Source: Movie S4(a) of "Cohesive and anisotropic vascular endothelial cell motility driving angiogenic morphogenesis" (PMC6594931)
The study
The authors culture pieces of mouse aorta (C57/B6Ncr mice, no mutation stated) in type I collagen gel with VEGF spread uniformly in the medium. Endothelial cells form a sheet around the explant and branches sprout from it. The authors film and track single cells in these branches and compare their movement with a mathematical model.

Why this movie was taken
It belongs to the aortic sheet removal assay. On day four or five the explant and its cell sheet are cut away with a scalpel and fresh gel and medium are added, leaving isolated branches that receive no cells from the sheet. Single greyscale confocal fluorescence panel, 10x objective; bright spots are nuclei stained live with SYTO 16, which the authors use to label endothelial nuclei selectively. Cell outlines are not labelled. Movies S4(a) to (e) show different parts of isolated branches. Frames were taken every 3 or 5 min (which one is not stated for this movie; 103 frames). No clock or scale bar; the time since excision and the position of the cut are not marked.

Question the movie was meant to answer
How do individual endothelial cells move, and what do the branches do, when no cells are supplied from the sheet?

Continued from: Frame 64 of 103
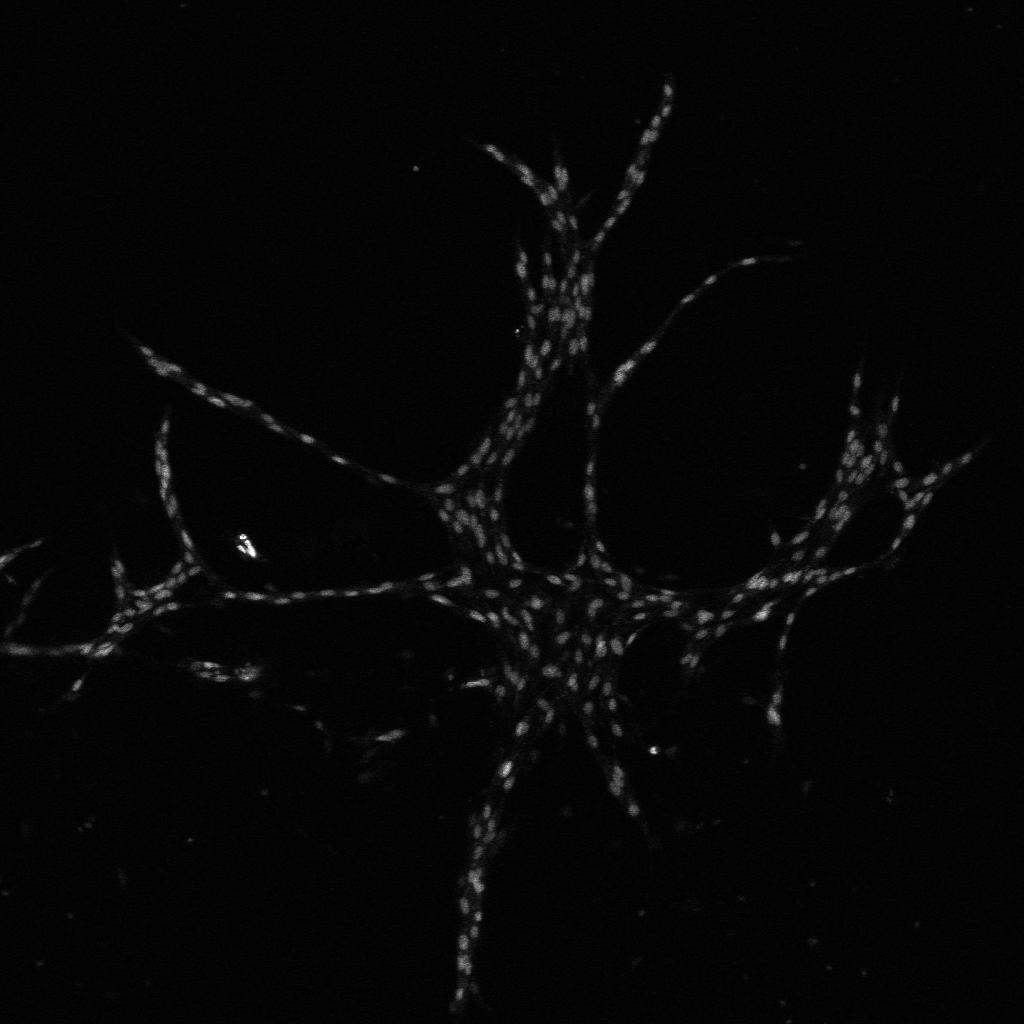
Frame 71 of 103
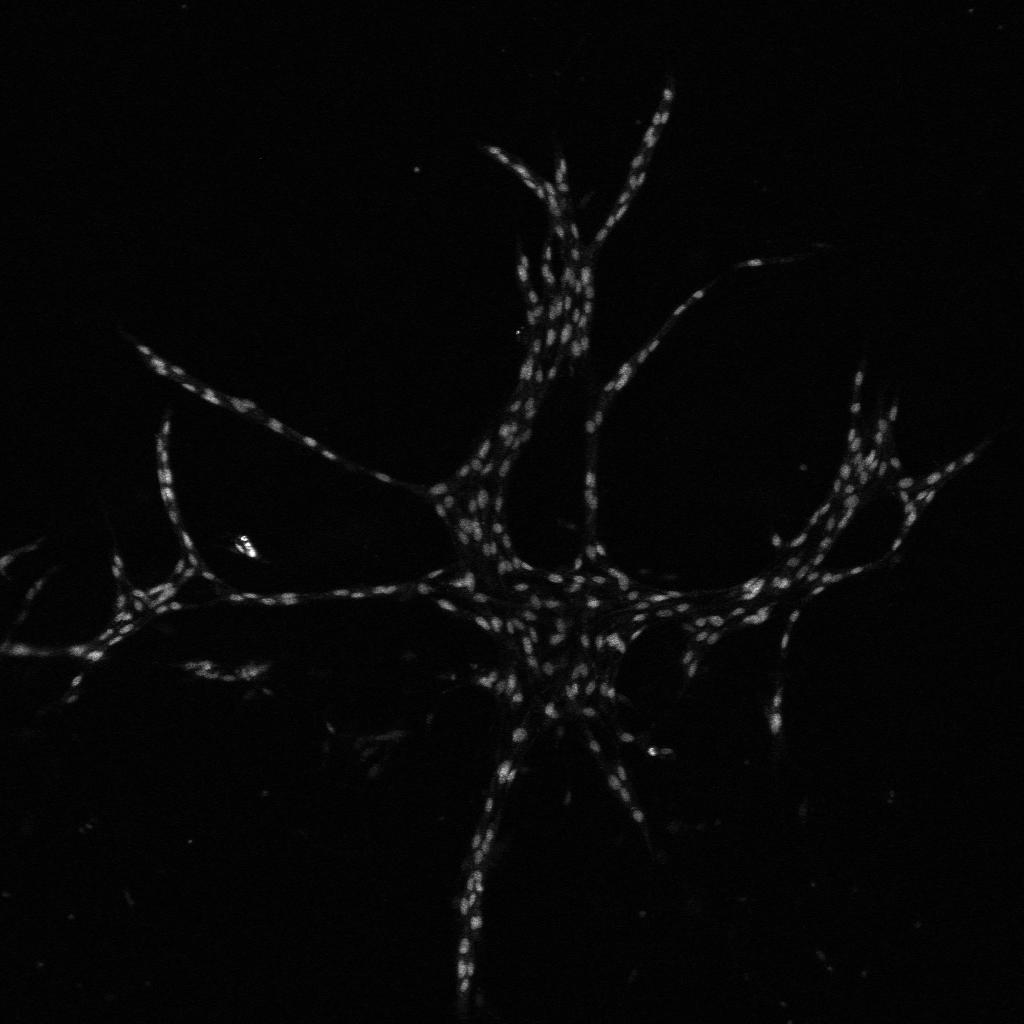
The front cell of the slender side branch is pulling away from its follower. Its nucleus advances only slightly, but the nucleus just behind, the former leader, slides faster toward the fork, and the distance between them grows by about half over these 21 to 35 minutes. Their trailing and leading ends now show as separate points with a dark stretch between, so contact there is at least very thin. Most of the separation thus comes from the follower leaving. The faint body in the gel stays ahead of the leader, and the leader's process now points toward it. The farthest signal belongs to that body, probably a separate, dimmer cell, rather than to the leader's own process.

Exchange continues behind. In the strand below the fork, the climbing and descending nuclei come side by side and then lie on opposite sides of each other. In the link to the upper-left branch, the two hub-derived nuclei keep moving outward and leave the mouth sparse, while the branch-side nucleus they approach still edges toward the hub. One short lower branch carries its leading nucleus slightly outward as its nuclei space out, suggesting gain by spreading, whereas the lower branch's leading nucleus slips back a little. Without sheet supply, the cells keep exploring, but extension here comes at the cost of thinning.

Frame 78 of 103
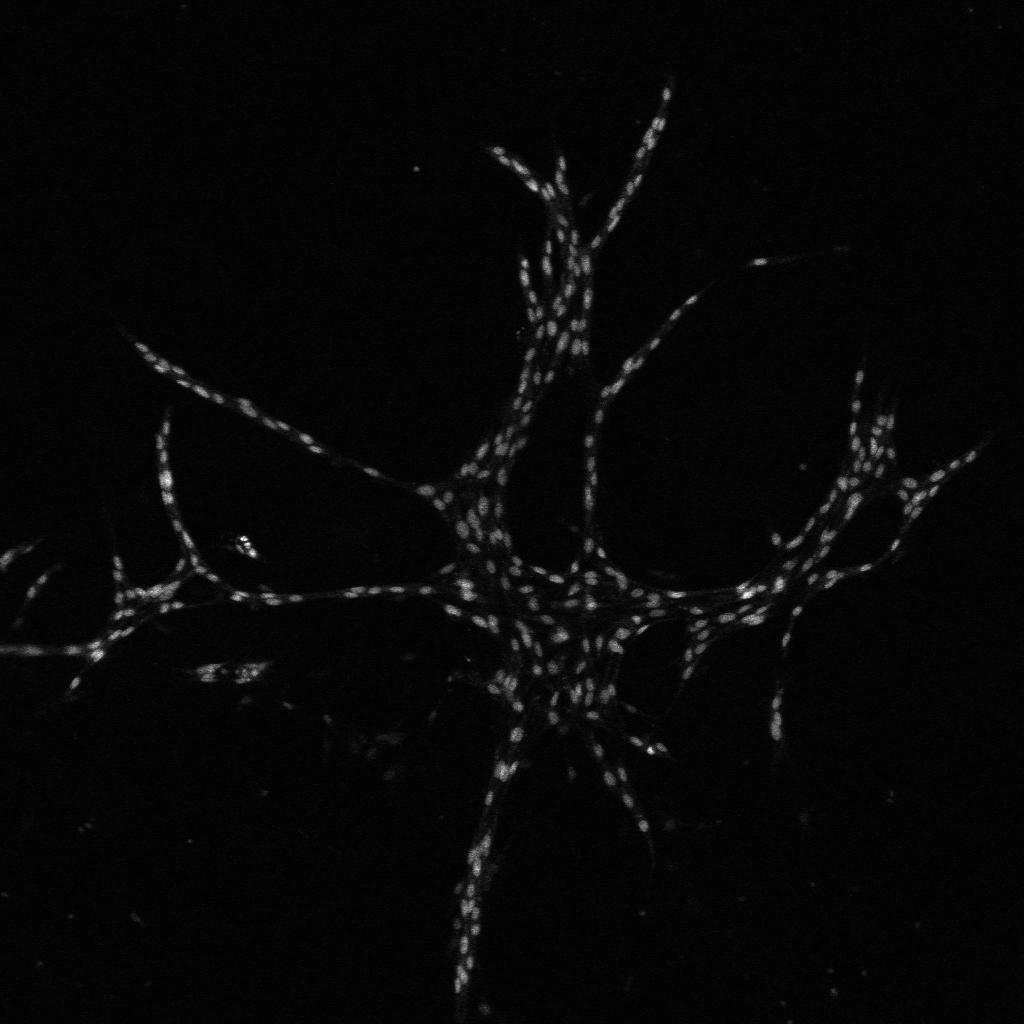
The leader of the slender side branch is now separated from its neighbours by a nucleus-free gap. Over these 21 to 35 minutes its nucleus creeps outward while the follower slips farther back. The faint trace between them has almost vanished, so their contact is probably stretched very thin or broken. Unlabelled outlines leave detachment unproven, but the leader clearly does not need a close follower to keep moving. Ahead of it, the faint body moves outward faster than the leader, and a thin line now joins the two: the leader has probably extended a process along the body's track, or the two touch.

Behind the fork, the supporting strand fills into a more even file as nuclei occupy its sparse stretch, probably by spreading from the crowded fork, so nearby cells are not being funnelled to the gap.

In the upper-left link, the hub resupplies locally: a nucleus moves into the mouth as the next edges outward, yet the branch's leading nuclei barely move. One short lower branch gains a little behind a longer process. Entry at a base therefore need not mean immediate advance at the tip.

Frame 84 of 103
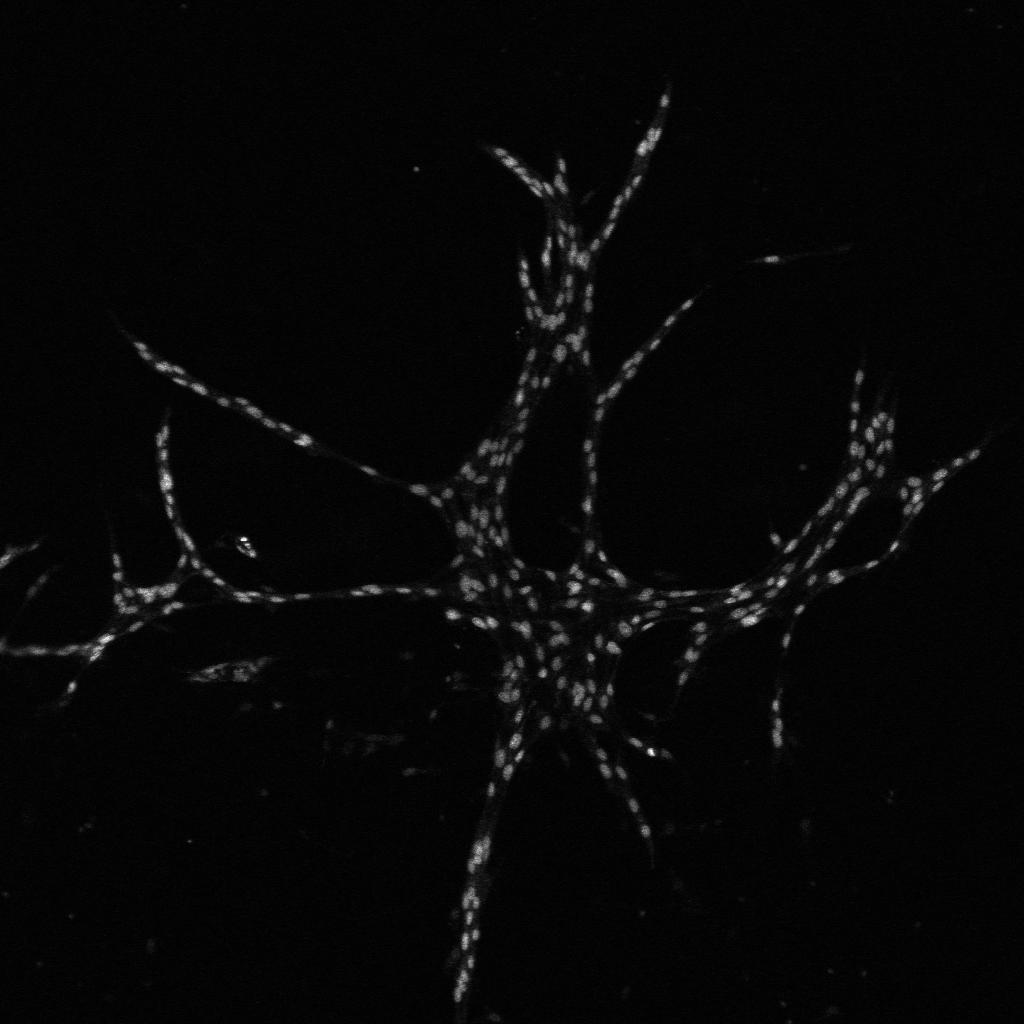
The isolated front cell of the slender side branch now moves its nucleus outward about twice as fast as before, by most of a nuclear length over these 18 to 30 minutes. Its process still runs up to the faint body ahead, which advances less, while the follower stays back and edges a little farther toward the fork. Continued advance without a nucleus close behind supports self-driven movement rather than pushing from behind. The cell probably grips collagen in front and draws its nucleus forward by actomyosin contraction, though nothing here reports force.

In the upper-left link, a nucleus that entered from the hub hours of travel ago reaches the innermost nucleus of the branch and slides alongside it until the two overlap. Two later nuclei follow it outward from the hub. The branch's leading nuclei edge outward by only a fraction of a nuclear length, so this inflow is not yet clearly lengthening it.

Small gains appear at the lower branch, some short lower branches and the left-hand cluster's lower sprout, which reverses its earlier retreat. The upper-right branch's leading nuclei drop back toward its base. Neighbouring ends still act independently.

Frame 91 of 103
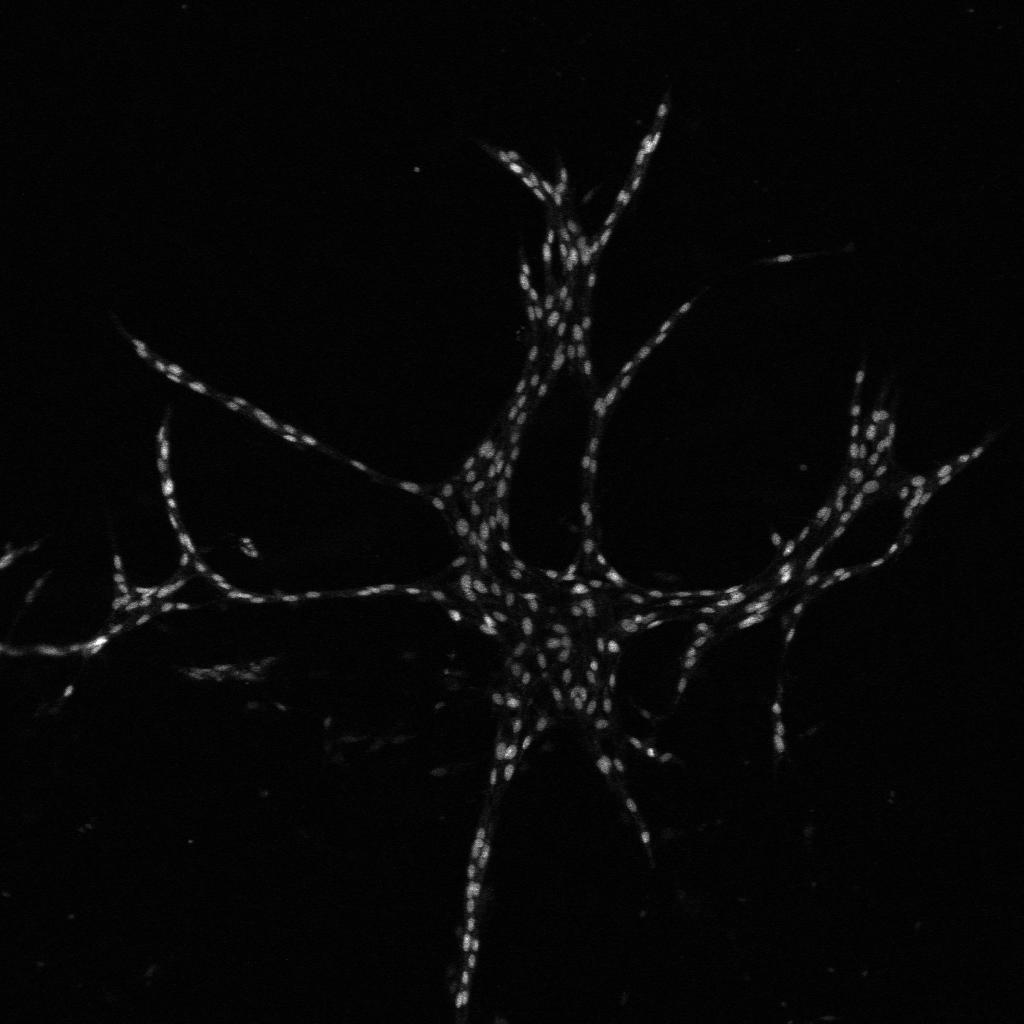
The isolated front cell of the slender side branch keeps its pace. Its nucleus slides steadily outward over these 21 to 35 minutes while its process draws back from the faint body ahead, leaving a dark gap between them. That gap makes the body look like a separate cell rather than the end of the leader's process. The follower edges back slightly, so the space behind widens and the leader gets no visible push.

In the upper-left link, the nucleus from the hub has now gone past the branch's innermost nucleus, which ends up behind it and shifts slightly hubward. The nuclei lay side by side as this happened, so they most likely slid past each other within the cord. Two later hub-derived nuclei keep moving outward. The branch's leading nuclei creep forward only slightly, so arriving cells mostly pack and rearrange behind them rather than lengthening the branch. The upper-right branch's front nucleus retreats further, while the lower branch's edges outward and a stretch near the lower branch's base empties of nuclei.

Nuclei crowded at a junction in the thick upper branch now spread among its strands.

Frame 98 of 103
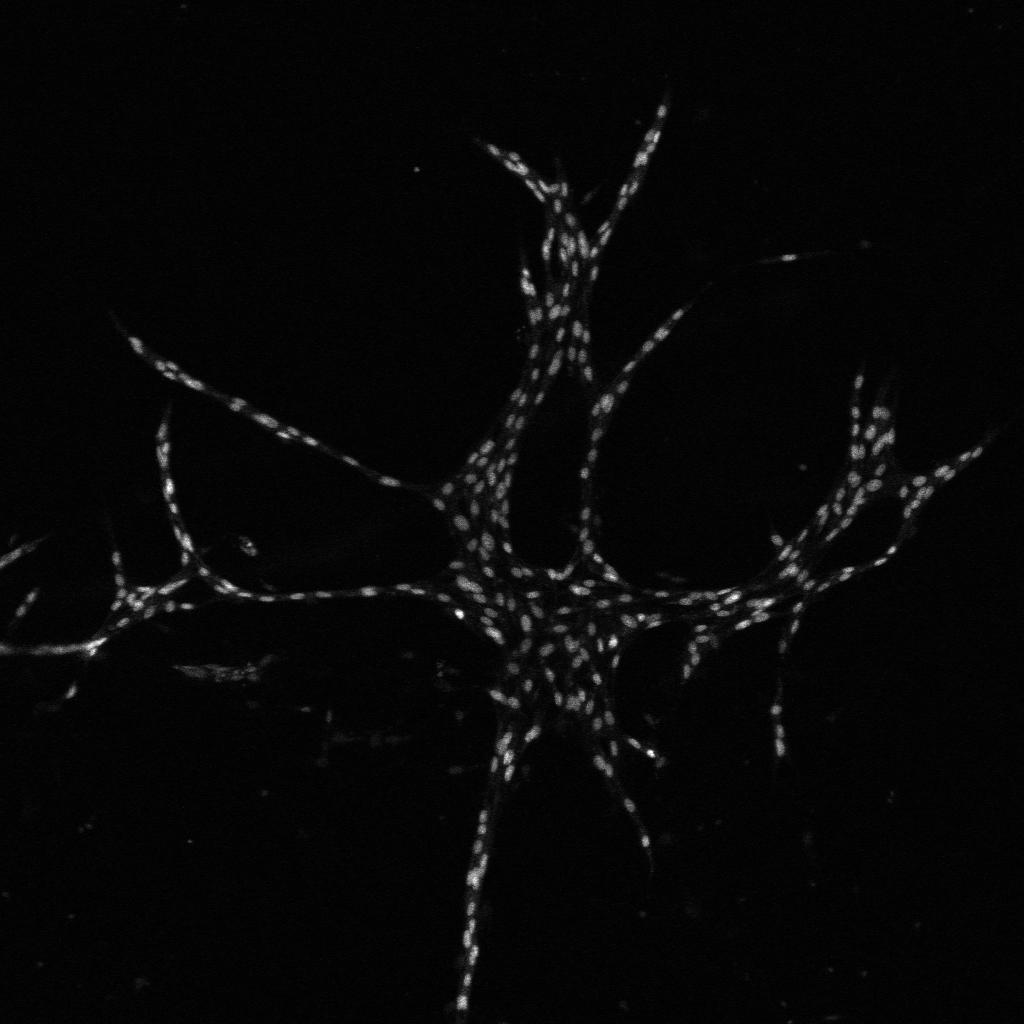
The isolated front cell of the slender side branch keeps crawling outward, a little more slowly than before, while the faint body ahead of it speeds up and draws away. The two therefore move independently, as separate cells would. In mouse aortic sprouts about a fifth of the cells are pericytes, which migrate along the sprout without matching the endothelial cells [PMC6770602]; the faint body could be such a cell or an endothelial cell out of focus. The follower slips farther back, so the gap behind the leader persists, but a faint trace in it hints that a thin contact, or a shared collagen track, may remain.

In the upper-left link, nuclei continue outward and leave the mouth sparse: the hub is not replacing them at once, and the branch's front nuclei gain very little. The curved top branch advances, whereas a short lower branch draws back its leading nuclei and fine process, so gain and loss still coexist.

A compact nucleus at the hub's left edge brightens as it shrinks, probably as chromatin condenses. Without a split or fragmentation, mitosis and early death remain possible.

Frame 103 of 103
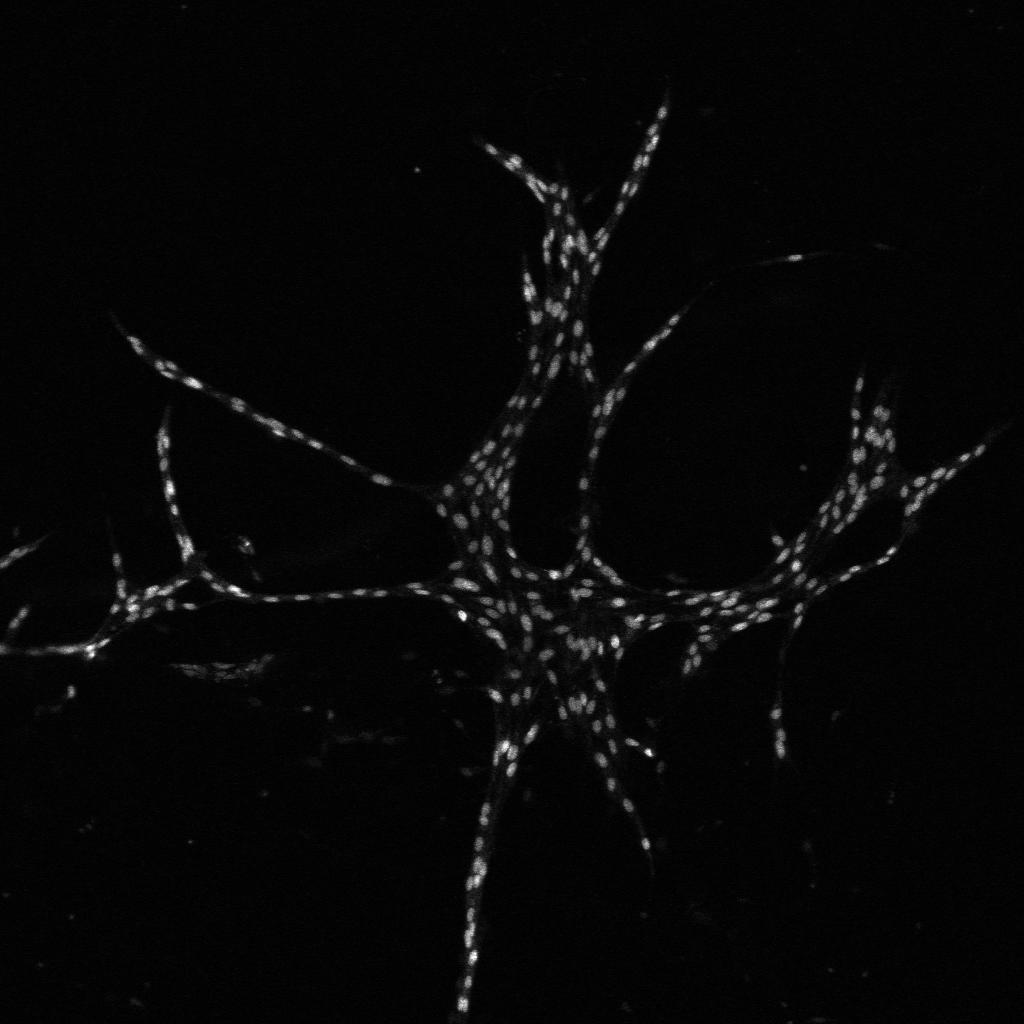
The isolated front cell of the slender side branch is still advancing on its own. Over these last 15 to 25 minutes its nucleus moves outward, the follower slips back slightly, and about eight nuclear lengths now separate them. A faint trace still crosses part of the gap, so detachment stays unproven. The faint body ahead moves faster again and lies well clear of the leader's process.

In the upper-left link, the innermost nucleus moves farther outward and no hub cell fills the mouth, yet the branch's leading nuclei hold their place. The process beyond the right-hand loop gains a little, whereas the upper-right branch's front nucleus edges back. The lower branch is now a nearly single file with an empty stretch near its base, so its added length has been bought by thinning. The compact nucleus at the hub's left edge stays bright without splitting or fragmenting, so its fate remains open.

Over roughly 5 to 8.5 hours, cells here stayed motile without the sheet, reversing, passing one another and rearranging while some ends advanced by spreading or local resupply. Whether lost supply limits elongation requires comparison with branches still attached to the sheet.

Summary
Endothelial cells in this severed aortic network keep migrating along shared cords, in both directions and past one another, probably by gripping collagen and neighbours, while branch shape depends on how cells distribute themselves. The movie spans about 5.1 h at 3-min intervals or 8.5 h at 5 min. By frame 8 (21 to 35 min) one cell had divided and another was fragmenting, while tips barely moved. From frames 16 to 46 (45 min to 3.75 h) nuclei entered sparse stretches while tips variously advanced, retreated or paused. Between frames 40 and 56 (2 to 4.6 h) the slender side branch's front cell fell back and another took the lead. From frame 64 (3.2 to 5.25 h) on, the new leader advanced alone as its followers moved hubward. Near frame 84 (4.2 to 6.9 h) a nucleus from the hub passed a branch nucleus in the upper-left link. By frame 103 the lower branch, two short lower branches and the right-hand loop's outer process had gained ground, the upper-left tip had gained little, and the curved top and upper-right branches ended slightly back.

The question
The movie answers this partly. Without sheet supply, individual cells stay motile, reverse and most likely exchange places, at the side branch's front (frames 30 to 56), below its fork (frames 56 to 71) and in the upper-left link (frames 78 to 91). Related cultures show the same forward and backward movement with frequent passing, called cell mixing [PMC10667370]. Branches stay largely in place, with gains of a few nuclear lengths at some ends and smaller losses at others. Several gains accompany thinning, as in the lower branch, which becomes a near single file with an empty stretch near its base; others follow local redistribution from the hub, so this network still has its own reserve. In other isolated networks of the study (Movies S3(a), S4(b)) some branches lengthen more than here. The movie cannot show that lost supply limits elongation: it lacks an attached control, the time since excision and an exact frame interval, and crowded nuclei cannot be followed reliably.

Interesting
The side branch's leader changes (frames 40 to 56) and the new one then moves on alone (frames 71 to 103), suggesting that it does not need pushing from behind. I am fairly sure of the nuclear gap, less sure that the cells passed rather than met and turned, and unsure of detachment. A faint body that left the cord near frame 52 travels ahead of it, perhaps a pericyte or an out-of-focus endothelial cell that the leader follows. Mosaic nuclear labels, a membrane or VE-cadherin reporter and an NG2 reporter would settle identity and contact; local myosin inhibition would test whether contraction draws the nucleus forward.

The upper-left link gains nuclei from the hub (frames 16 to 103) while the branch front barely advances. Arriving cells may pack behind a limiting front cell, such as one held by dense matrix. Filling is clear, the cause speculative. Imaging collagen, tracking single cells and softening or ablating the front would test it.

A likely mitosis and a likely apoptosis occur close together (frames 1 to 25), so turnover may alter the reserve. I am fairly confident of the division, less of the death. A histone reporter, caspase sensor and endothelial marker, compared with attached branches, would measure turnover.

